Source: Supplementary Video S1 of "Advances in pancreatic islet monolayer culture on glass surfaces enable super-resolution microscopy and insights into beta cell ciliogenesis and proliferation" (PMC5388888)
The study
The authors dissociate rat or human islets into single cells, grow them on coated glass coverslips in different culture media, and examine their identity, function and fine structure by live-cell and super-resolution microscopy.

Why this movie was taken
It tests the function of beta cells in the monolayer. Islet cells from 5-day-old rats, grown in neuronal medium on laminin-coated glass, carry an adenovirus expressing the cytosolic ratiometric calcium sensor YC3.6cyto (a Cameleon) under the rat insulin promoter, so beta cells are the labelled cells. Single greyscale panel, widefield epifluorescence, 40x oil objective, 37 °C. Which emission channel is shown, or whether it is a ratio, is not stated. Printed labels give the solution: 2.5 mM glucose at the start, then 16.7 mM glucose, diazoxide (opens ATP-sensitive K+ channels) and 35 mM KCl (depolarises), added by hand. The printed clock (min:s) runs from 00:00 to 23:44; distinct images are about 4 s apart, calculated from the clock, and most appear twice. Scale bar 20 µm.

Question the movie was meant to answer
Does the sensor signal in the beta cells change with each solution, and how do neighbouring cells compare in timing?

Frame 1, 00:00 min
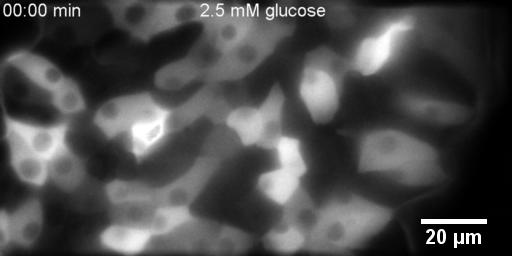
These are beta cells from newborn rat islets, spread as a flat, patchy sheet in which many labelled cells touch. Their cytoplasm is filled with YC3.6cyto, a sensor too large to enter the nucleus readily, so nuclei stand out as darker discs, as in the cluster in the close-up. The dark areas between them may hold non-beta cells, beta cells the virus missed, or bare glass.

In beta cells generally, glucose metabolism raises ATP relative to ADP and closes KATP channels. The membrane depolarises, voltage-gated calcium channels open, and the calcium that enters triggers insulin release. Connexin-36 gap junctions can synchronise neighbours. High glucose will test this whole chain; diazoxide should interrupt it by holding KATP channels open, and KCl should bypass metabolism by depolarising the membrane directly.

At 2.5 mM glucose, below the usual stimulatory threshold, most cells should be polarised with low calcium, but a single frame cannot show that. The brightest cells are not necessarily high in calcium: sensor expression and cell thickness also set brightness, and the clear nuclear shadows suggest an intensity image rather than a ratio. Each cell must therefore be compared with itself over time, and the direction of change depends on the unstated channel: with rising calcium, YFP emission increases and CFP emission falls.

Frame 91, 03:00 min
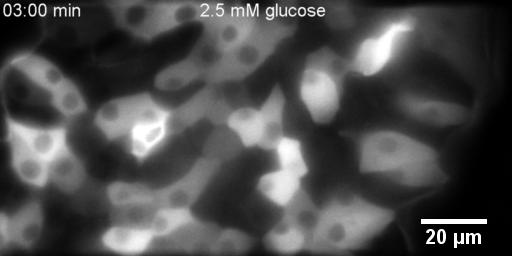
The beta cells hold a steady baseline through three minutes in 2.5 mM glucose: no labelled cell shows a lasting rise or fall in sensor signal, and no change passes between touching neighbours. The slight shift in the grey patch inside the brightest cell comes with a small drift of the whole sheet, and its cytoplasm is close to saturation, so I would not read it as a calcium event.

This fits cells whose KATP channels are mostly open, keeping the membrane polarised and voltage-gated calcium channels shut. It does not prove that calcium is low, because a steady signal could also come from a steady raised level, and neonatal beta cells are known from other work to be less tightly silenced at low glucose. Brief or small transients could also be missed in a single intensity image. The stable signal, with little visible bleaching, gives each cell its own reference for the switch to 16.7 mM glucose.

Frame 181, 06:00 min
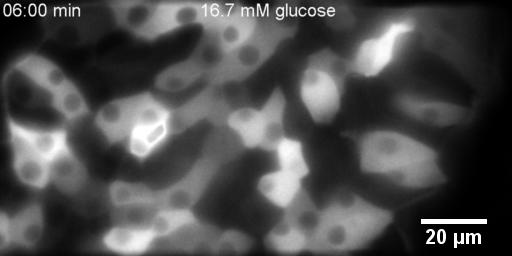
The beta cells begin to fire one group at a time once the solution is switched to 16.7 mM glucose, but the sheet has not responded as a whole. The baseline stays flat until the new label appears at 05:04. Between 05:12 and 05:20 the lower cells of the left-hand cluster brighten by up to 17% and fall back, while other cells change by only a few percent, so a focus shift is unlikely. From 05:56 the group at the upper edge brightens by about a quarter, and one end of the large polygonal cell on the right begins to follow by 06:00.

If this is YFP emission, each rise reports calcium entry. A delay of some 50 s for the upper-edge group fits glucose mixing in, being metabolised and closing KATP channels. Eight seconds for the left-hand cluster is short for that sequence, so its first burst may have been spontaneous or set off by the fluid addition. The patchy onset suggests that cells differ in threshold or metabolic speed and are not yet tightly coupled.

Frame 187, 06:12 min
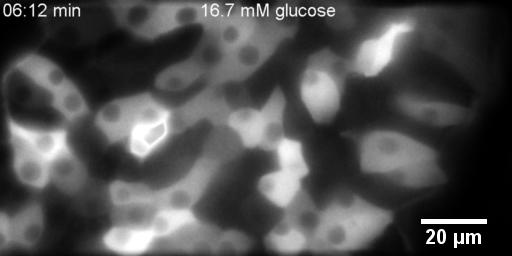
The beta cells now fire in sequence across much of the sheet instead of sharing one rise. The group at the upper edge, highest at 06:00, fades by 06:08. At 06:04 the upper-central cells, the cell wrapped around the brightest one, the spindle-shaped cell near the right margin and the large polygonal cell all brighten, and the strip-like cell peaks by 06:08. The long cell below the gap, its small neighbour and the angular cell follow at 06:12, as the earlier groups fall. Single rises reach 20 to 30% and last only about 8 s. The left-hand cluster's lower cells, the two-lobed cell and the upper-right pair stay out.

Opposite changes in different cells rule against a focus shift or lamp change, so this is real calcium activity. If this is YFP emission, each rise is a burst opening calcium channels and each fall is repolarisation and clearance.

The route from upper edge through strip and long cell to the angular cell runs through adjoining cells, as a gap-junction wave would. But some 58 µm in 12 s, about 5 µm/s, is far slower than the 54 to 139 µm/s of calcium waves in mouse islet slices (PMC3855743), so weak, step-by-step coupling or independent firing fits better. The polygonal cell fires with the strip about 55 µm away, without a visible labelled bridge.

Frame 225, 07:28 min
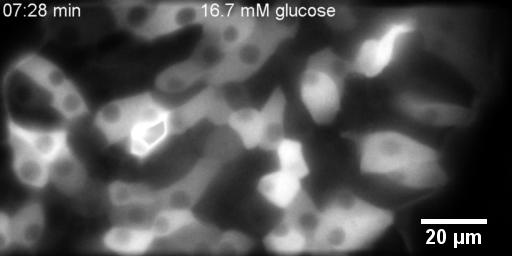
The beta cells keep firing brief, separate calcium events in 16.7 mM glucose instead of settling into a shared sustained rise. The sequence ends at 06:16, when the angular cell, the bright cell at the lower edge and the small cell beneath the two-lobed cell take their turn; the long cell and its neighbour have already dropped back together. If this is YFP emission, the falls report calcium channels closing on repolarisation while pumps in the plasma membrane and ER clear the calcium.

A fairly quiet minute follows, broken by single events in the spindle-shaped cell near the right margin at 06:56 and the strip-like cell at 07:04. By 07:28 a new set has risen within about one or two 4 s steps: the strip-like cell, the two-lobed cell, the small cell beneath it, the broad cell at the lower right and the large polygonal cell, mostly by 20 to 30%.

The long cell, which meets the strip and fired after it at 06:12, now barely changes. That weakens the idea of a wave reaching every touching neighbour and favours weak or patchy coupling. The strip and the polygonal cell have now fired together twice although they do not touch, so unlabelled cells may link them, or the timing may be coincidental.

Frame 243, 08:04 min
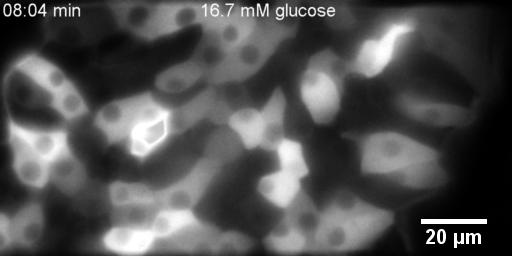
The beta cells end one round of brief calcium events and begin another in a different part of the sheet. The strip-like, polygonal and lower-right cells fall by 07:36, so their rises at 07:28 were transients; the star-shaped cell touching the two-lobed one joins briefly at 07:32. As they fade, the spindle-shaped cell near the right margin fires at 07:36 and the elongated cell at the upper right at 07:40 to 07:44. The pale cell beside it rises too, but the bright oval cell hardly changes.

A local cluster then lights up: the bright cell at the lower edge and the long cell's small neighbour rise by 08:00, followed by the angular and long cells by 08:04, each by roughly a fifth to a quarter. This is the second time this group has fired within some 8 s, which supports local coupling, probably through gap junctions. Its order is not fixed, since the lower-edge cell came late at 06:16 and leads now.

At 08:04 the outer of the two joined cells over the dark gap in the left-hand cluster also brightens, by nearly 30%, far from the lower group. If this is YFP emission, glucose is driving repeated bursts of calcium entry, each cleared within seconds.

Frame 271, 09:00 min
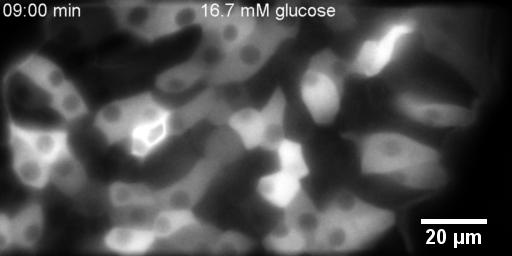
The beta cells finish the latest round with one more local burst and then fall quiet for most of a minute, although glucose is still 16.7 mM. At 08:08 to 08:12 the lower cells of the left-hand cluster brighten by about a fifth, just after the neighbouring cell above them peaked at 08:04. The small cell beneath the two-lobed cell fires at 08:12, while the lower cluster fades. The order within the left-hand cluster suggests activity passing between neighbours with a delay of a few seconds, although independent firing could give the same order once.

From about 08:20 to 08:56 there is only a slow, weak swell in the cells at the lower left corner. At 09:00 the spindle-shaped cell near the right margin brightens by about a quarter, its fourth burst in three minutes, and the two-lobed cell begins to rise; the elongated upper-right cell does not change. If this is YFP emission, the falls report repolarisation and clearance within some 8 s.

Such gaps suggest that glucose holds these cells near threshold, probably with some KATP channels still open, rather than keeping them continuously depolarised. Bleaching would not explain falls confined to particular cells.

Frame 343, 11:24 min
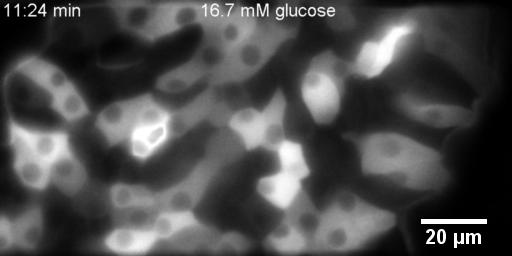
The beta cells keep firing in 16.7 mM glucose as brief bursts in small groups, in changing places and with no shared rise. The two-lobed cell and the small cell beneath it brighten by 09:04, and the star-shaped cell follows at 09:08. The lower left-hand cluster fires at 09:36, by about a fifth, as does the lower-edge cell. The elongated cell at the upper right starts at 09:40 and the oval cell joins by 09:44, the first burst in which both take part fully. At 09:52 to 10:00 activity appears in the upper-central cells, the star-shaped and two-lobed cells and the small cell beneath. The spindle-shaped cell fires at 09:52 and 10:36. The small cell fires again at 11:04, and part of the upper-central group at 11:08.

If this is YFP emission, each rise is a burst of calcium entry cleared within about 4 to 12 s. The same neighbours keep recurring together, which fits islands of cells linked by gap junctions with weak links between islands. The elongated cell's head start of up to one 4 s step suggests that it drives the oval cell.

Single cells rest for tens of seconds between bursts, probably because glucose only just lifts them over threshold; newborn beta cells may couple glucose metabolism to KATP closure incompletely.

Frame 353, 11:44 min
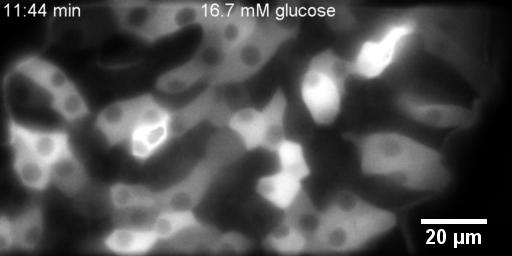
The beta cells fire group after group within 20 s, still in 16.7 mM glucose. The inner of the two joined cells over the left-hand dark gap flickers at 11:24. The lower cells of that cluster brighten by almost a fifth at 11:28. The lower-edge and angular cells and the spindle-shaped cell rise at 11:32, the long cell and its small neighbour at 11:36, and by 11:40 these have faded. At 11:44 the elongated and oval cells at the upper right brighten together by a fifth, when almost everything else is quiet.

The lower cluster has now recruited the same cells three times, and the upper-right pair has fired jointly twice, about two minutes apart, so chance timing is unlikely within each group. Gap junctions could carry the depolarisation, and the pale cell between the upper-right pair rises with them. Whether one group triggers the next is much less certain, since the order of groups differs from the 06:00 sequence and wide unlabelled areas lie between some of them. Shared secreted signals remain possible.

If this is YFP emission, the upper-right pair opened its calcium channels within one 4 s step, too close this time to tell which led.

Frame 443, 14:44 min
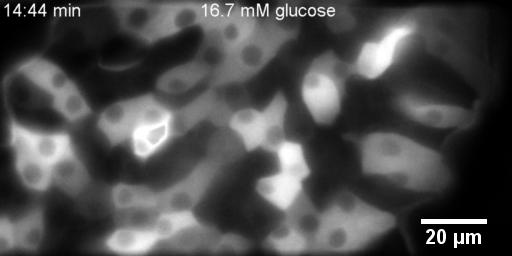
The beta cells rest for almost a minute after the upper-right burst, which is over by 11:52, and then resume small, separate events in 16.7 mM glucose. The spindle-shaped cell and part of the upper-central group fire at 12:48. The elongated upper-right cell fires at 13:52 by about 16%, with the pale cell but without the oval cell. The small cell beneath the two-lobed cell fires at 14:00, the long cell's small neighbour and the lower-edge cell at 14:12 to 14:16, the strip-like and upper-central cells with the two-lobed cell's upper lobe at 14:32, and the spindle-shaped cell again at 14:44.

The coupled groups are therefore flexible. The oval cell misses a burst that it shared twice before, and the lower-edge cell and small neighbour now fire without the angular and long cells that joined them at 06:12, 08:04 and 11:36. If this is YFP emission, the likely reading is that gap-junction current from a firing cell recruits a neighbour only when that neighbour is already close to threshold. The absent cells may have been refractory or more polarised.

Glucose still produces no sustained, sheet-wide response.

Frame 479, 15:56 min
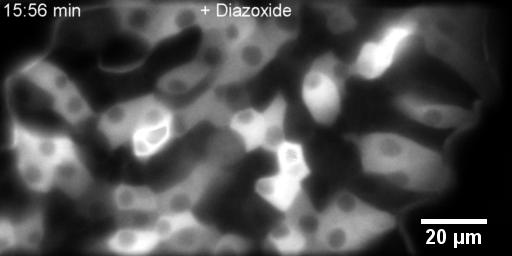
The upper-right beta cells fire once more in high glucose, and here one clearly precedes the other: the elongated cell peaks at 15:12, the oval cell at 15:20. If this is YFP emission, depolarisation probably passed from the elongated cell, through the pale cell between them, to the oval one. At about 8 s between peaks, the link looks weak.

Diazoxide, labelled from 15:44, should hold KATP channels open, repolarising the cells and stopping calcium entry even while glucose metabolism continues. Instead, the first response is a rise. From 15:48 most cells brighten by a few percent as edges and nuclei sharpen, so refocusing during the addition explains part of it. By 15:56 some cells stand well above that: the small cell beneath the two-lobed one by about 20%, the star-shaped cell by 14%, and the two-lobed cell, whose upper lobe turns grey through saturation.

These sizes match the bursts in glucose and differ from cell to cell, so a last round of calcium activity before the drug takes hold is likelier than focus alone. It may have been set off by the fluid addition itself. The pair that fired at 15:12 to 15:20 barely takes part, as expected if it is still refractory.

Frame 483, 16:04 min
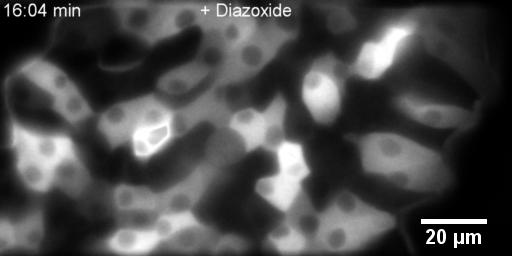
The last round of activity in the sheet passes through the remaining cells and ends, seconds after diazoxide is added. At 16:00 the strip-like cell brightens by almost a fifth, and the outer cell over the dark gap and the lower left-hand cells by about 14%, just as the two-lobed and star-shaped cells begin to fall. By 16:04 the strip, the star-shaped cell, the long cell and the upper-central cells are back near or below their starting levels, and the two-lobed cell's upper lobe loses most of its grey saturated patch. The spindle-shaped cell reaches its peak only now.

Such staggered peaks cannot come from one focus change, although the sharpened edges show that focus contributes a few percent. If this is YFP emission, almost every group except the upper-right pair and the polygonal cell gave a calcium burst within about 12 s, the widest recruitment since glucose was added. An abrupt mechanical or mixing stimulus from adding the solution by hand could push many near-threshold cells over together.

Diazoxide, by opening KATP channels, could have ended these bursts, but bursts in glucose ended just as quickly without it. Lasting silence would be the stronger evidence for block.

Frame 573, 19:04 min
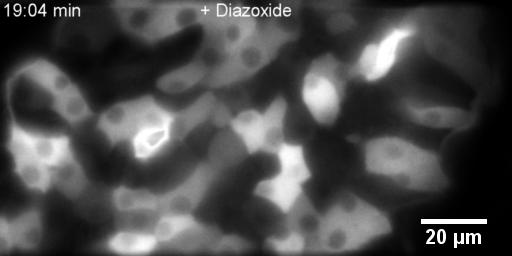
The beta cells are silent in diazoxide. The burst at its addition is over by about 16:08, and for the next three minutes no labelled cell shows a brief rise beyond a few percent, whereas every group had fired in the ten minutes before and the longest pause across the sheet in glucose was about a minute. This fits KATP channels held open, clamping the membrane near the potassium potential and keeping calcium channels shut despite 16.7 mM glucose. Silence sampled every 4 s, in cells that had been active until the drug arrived, is good evidence of block, though there is no untreated sheet for comparison.

Most cells also settle 3 to 10% below their level before the drug by about 17:00 and later creep back up. A lower resting calcium could cause the fall, but nuclei blur and thin margins fade at the same time, so gradual focus drift explains it as well.

The elongated cell at the upper right now resolves into a near-saturated strip and a dimmer, rounder body, so what I treated as one cell is probably two; the bursts were readable in the dimmer body. KCl should show whether these quiet cells remain excitable.

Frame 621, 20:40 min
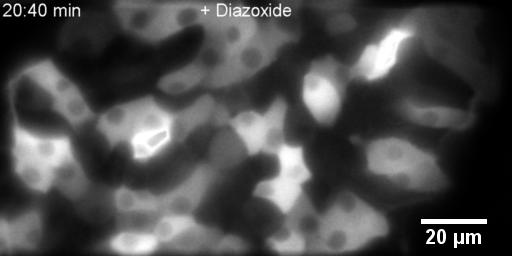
The beta cells stay silent in diazoxide for another minute and a half: no labelled cell gives a burst, and the sheet has now been quiet for over four minutes. This strengthens the case for block by open KATP channels.

What does change is cell shape. In the left-hand cluster, the outer of the two joined cells over the dark gap pulls its rounded edge into a straighter, more pointed outline while both nuclei barely move, so drift or focus alone is a poor explanation. These are probably two cells and not one binucleate cell, because in glucose the outer part fired strongly at 08:04 and the inner part fired alone at 06:08 and 11:24. In the middle of the sheet, a pale cell lying beyond the tip of the long cell rounds up into a disc, and a dark gap opens between them. The thin margin at the right of the sheet also shifts slightly inward.

All of these changes probably reflect slow actomyosin tension or local loss of adhesion. None of the reshaping cells gives a calcium burst, so nothing ties shape to calcium, and the timing alone does not implicate diazoxide.

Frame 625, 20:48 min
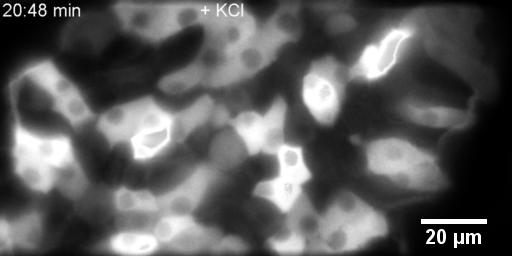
The beta cells across the whole sheet depolarise together in 35 mM KCl, their first truly shared response. At 20:44, with the label just on, they are only a few percent brighter. Within the next 4 s step practically every labelled cell that is not already saturated rises, mostly by 15 to 35%: the left-hand cluster, the upper-edge and upper-central groups, the strip and long cells, the star-shaped cell, the upper-right pair, the polygonal cell and the cells at the lower edge. Grey patches spread or appear in the brightest, including the two-lobed cell, as expected from saturation.

Raised external potassium shifts the potassium equilibrium potential to roughly -35 to -40 mV, so even cells with KATP channels held open should depolarise and open calcium channels. Because the stimulus reaches every cell directly, separated cells respond together without gap junctions. Brightening on depolarisation fits YFP emission, and shows that the silence in diazoxide was not loss of excitability or sensor function.

Nuclei and thin margins also sharpen, so refocusing contributes, but the rise is several times the few percent that refocusing seemed to add at the diazoxide addition. Its persistence still needs following.

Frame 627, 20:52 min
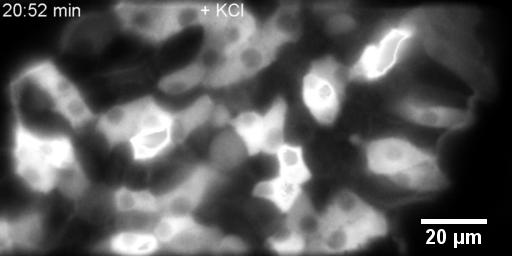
The beta cells hold or slightly extend the signal they reached in KCl. Most are already at or near their peak by 20:52. The large polygonal cell rose in the same step as the rest, by 27%, and goes on to 35%; the spindle-shaped cell near the right margin and the upper-edge group are also still climbing. The two-lobed, star-shaped and oval cells stay high, although the saturated ones could not show a further rise.

If this is YFP emission, calcium is still entering through voltage-gated channels kept active by the potassium depolarisation. The cells therefore share their start within one 4 s step but differ in how fast they fill. Potassium added by hand may reach some later, or their channels and calcium buffering may differ. A spread through gap junctions is not needed, because slower and faster cells lie side by side and far apart alike.

Focus is still shifting, as the oval cell's nucleus and thin processes between cells sharpen, and it could add a little to the rise. A second sample 4 s later does not yet establish a sustained response.

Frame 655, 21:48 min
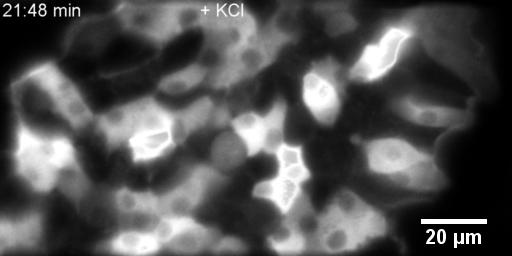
The beta cells show a sustained response to KCl: after nearly a minute all remain brighter than before it, whereas the bursts in glucose faded within seconds. If this is YFP emission, high potassium is holding the membrane depolarised, so calcium keeps entering.

The cells now diverge widely. The star-shaped, spindle-shaped and lower-left cells keep almost all of their rise, and the polygonal cell, which climbed until about 21:20, keeps most of it. In the two-lobed cell the grey saturation patches broaden and a middle one appears, so its signal is held or still climbing. Most other cells have begun to decline: the upper-central, strip and long cells keep about two thirds of their rise, and the lower-edge cell, which loses its patch, only about half. The lower left-hand cells also keep about two thirds.

This split between peak and lower plateau is what calcium-channel inactivation and pumps catching up would produce, with different strength in each cell. Focus is an unlikely cause, because fine detail stays about equally sharp and neighbouring cells follow different courses.

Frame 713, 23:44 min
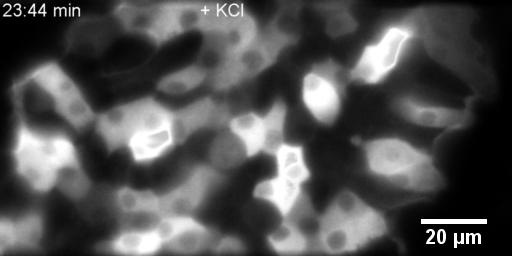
The beta cells keep part of their KCl response to the end of the recording, three minutes after it began, but in most it is running down. The upper-central, strip and long cells hold only about 35 to 40% of their peak rise, and the lower-edge cell and the dimmer body of the elongated cell are almost back to where they started. Others hold on: the spindle-shaped and lower-left cells keep 90% or more, and the star-shaped and polygonal cells about 70%. The oval cell loses its small central patch by about 22:24 and the two-lobed cell's patches shrink, so their signal is easing too. The group at the upper edge dips and then regains most of its rise, while the left-hand cluster stays roughly level.

If this is YFP emission, calcium is easing down in many cells as channels inactivate and pumps catch up, although high potassium should keep the membrane depolarised. Bleaching contributes little, since baselines did not fall over the previous 20 minutes.

Overall, glucose evoked brief bursts in single cells and small recurring groups, diazoxide brought silence after one last round, and KCl drove a near-simultaneous, longer rise. That sequence fits working KATP and calcium channels with patchy coupling, although without a ratio the calcium levels themselves remain unmeasured.

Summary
Beta cells turn glucose metabolism into electrical activity: rising ATP closes KATP channels, the membrane depolarises and calcium enters. In 2.5 mM glucose the labelled cells held a steady sensor signal. After the switch to 16.7 mM (label on at 05:04), a burst in the left-hand cluster at 05:16 came almost too soon for metabolism. From 05:56 all groups fired repeatedly: rises of mostly 10 to 30%, lasting about 4 to 12 s. From 06:00 to 06:16 activity stepped from the upper edge to the lower edge. No sustained, sheet-wide rise followed, yet the sheet was rarely quiet for more than a minute.

Diazoxide (label 15:44) was met by one last, staggered round of bursts at 15:56 to 16:04, then by silence until 20:44, as expected if open KATP channels hold cells polarised. In KCl practically every cell rose within one 4 s step at 20:48. Many then declined, some almost to their earlier level by 23:44, while others held. Calcium readings assume YFP emission, which the rise on direct depolarisation supports; focus and saturation limit comparisons of size.

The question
Yes, the signal changes with each solution: steady in low glucose, bursting in high glucose, silent in diazoxide after a brief burst, and raised in KCl. Glucose bursts are asynchronous across the sheet but shared within small groups. The lower cluster fired together around 06:12, 08:04 and 11:36, and the lower left-hand cells at 05:16, 08:08, 09:36 and 11:28. At the upper right the elongated cell and the oval cell shared bursts at 09:44, 11:44 and 15:12 to 15:20; where the delay can be resolved, the elongated cell leads. KCl is nearly synchronous in all cells, including the polygonal one.

Block by diazoxide is well supported, since cells fired until it arrived and none did for over four minutes afterwards. What triggered the burst at its addition is unclear; the two companion recordings in this study show one at the same point, so fluid addition is a likely cause. Without a stated channel or ratio, calcium amplitude is not measured.

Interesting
Local partnerships are flexible. The elongated cell fired at 07:40 and 13:52 with little or no response in the oval cell, and the lower-edge cell and its small neighbour fired at 14:12 to 14:16 without the angular and long cells. The first sequence moved at about 5 µm/s, against 54 to 139 µm/s for calcium waves in mouse islet slices (PMC3855743). Weak gap-junction coupling with changing excitability would explain both; I am moderately confident. Faster ratiometric imaging with a connexin-36 blocker, or paired patch recordings, would test it.

The run-down in KCl differed strongly between cells: the spindle-shaped cell kept nearly all of its rise and the lower-edge cell little. Differences in calcium-channel inactivation or clearance are plausible, and focus is a weak alternative because detail stayed sharp. Ratio imaging with controlled perfusion, then calcium-channel or SERCA blockers, would help.

Cells reshaped during diazoxide: the left-hand cell beside the dark gap straightened its edge while the nuclei barely moved, and a pale cell near the long cell rounded up. The left-hand pair of nuclei belongs probably to two cells, since its two parts could fire separately. In a companion recording in the same medium the sheet's margin also retracted during diazoxide, so the link deserves a test. Actomyosin tension is a guess; F-actin imaging, with and without blebbistatin and with a vehicle control, would address it.

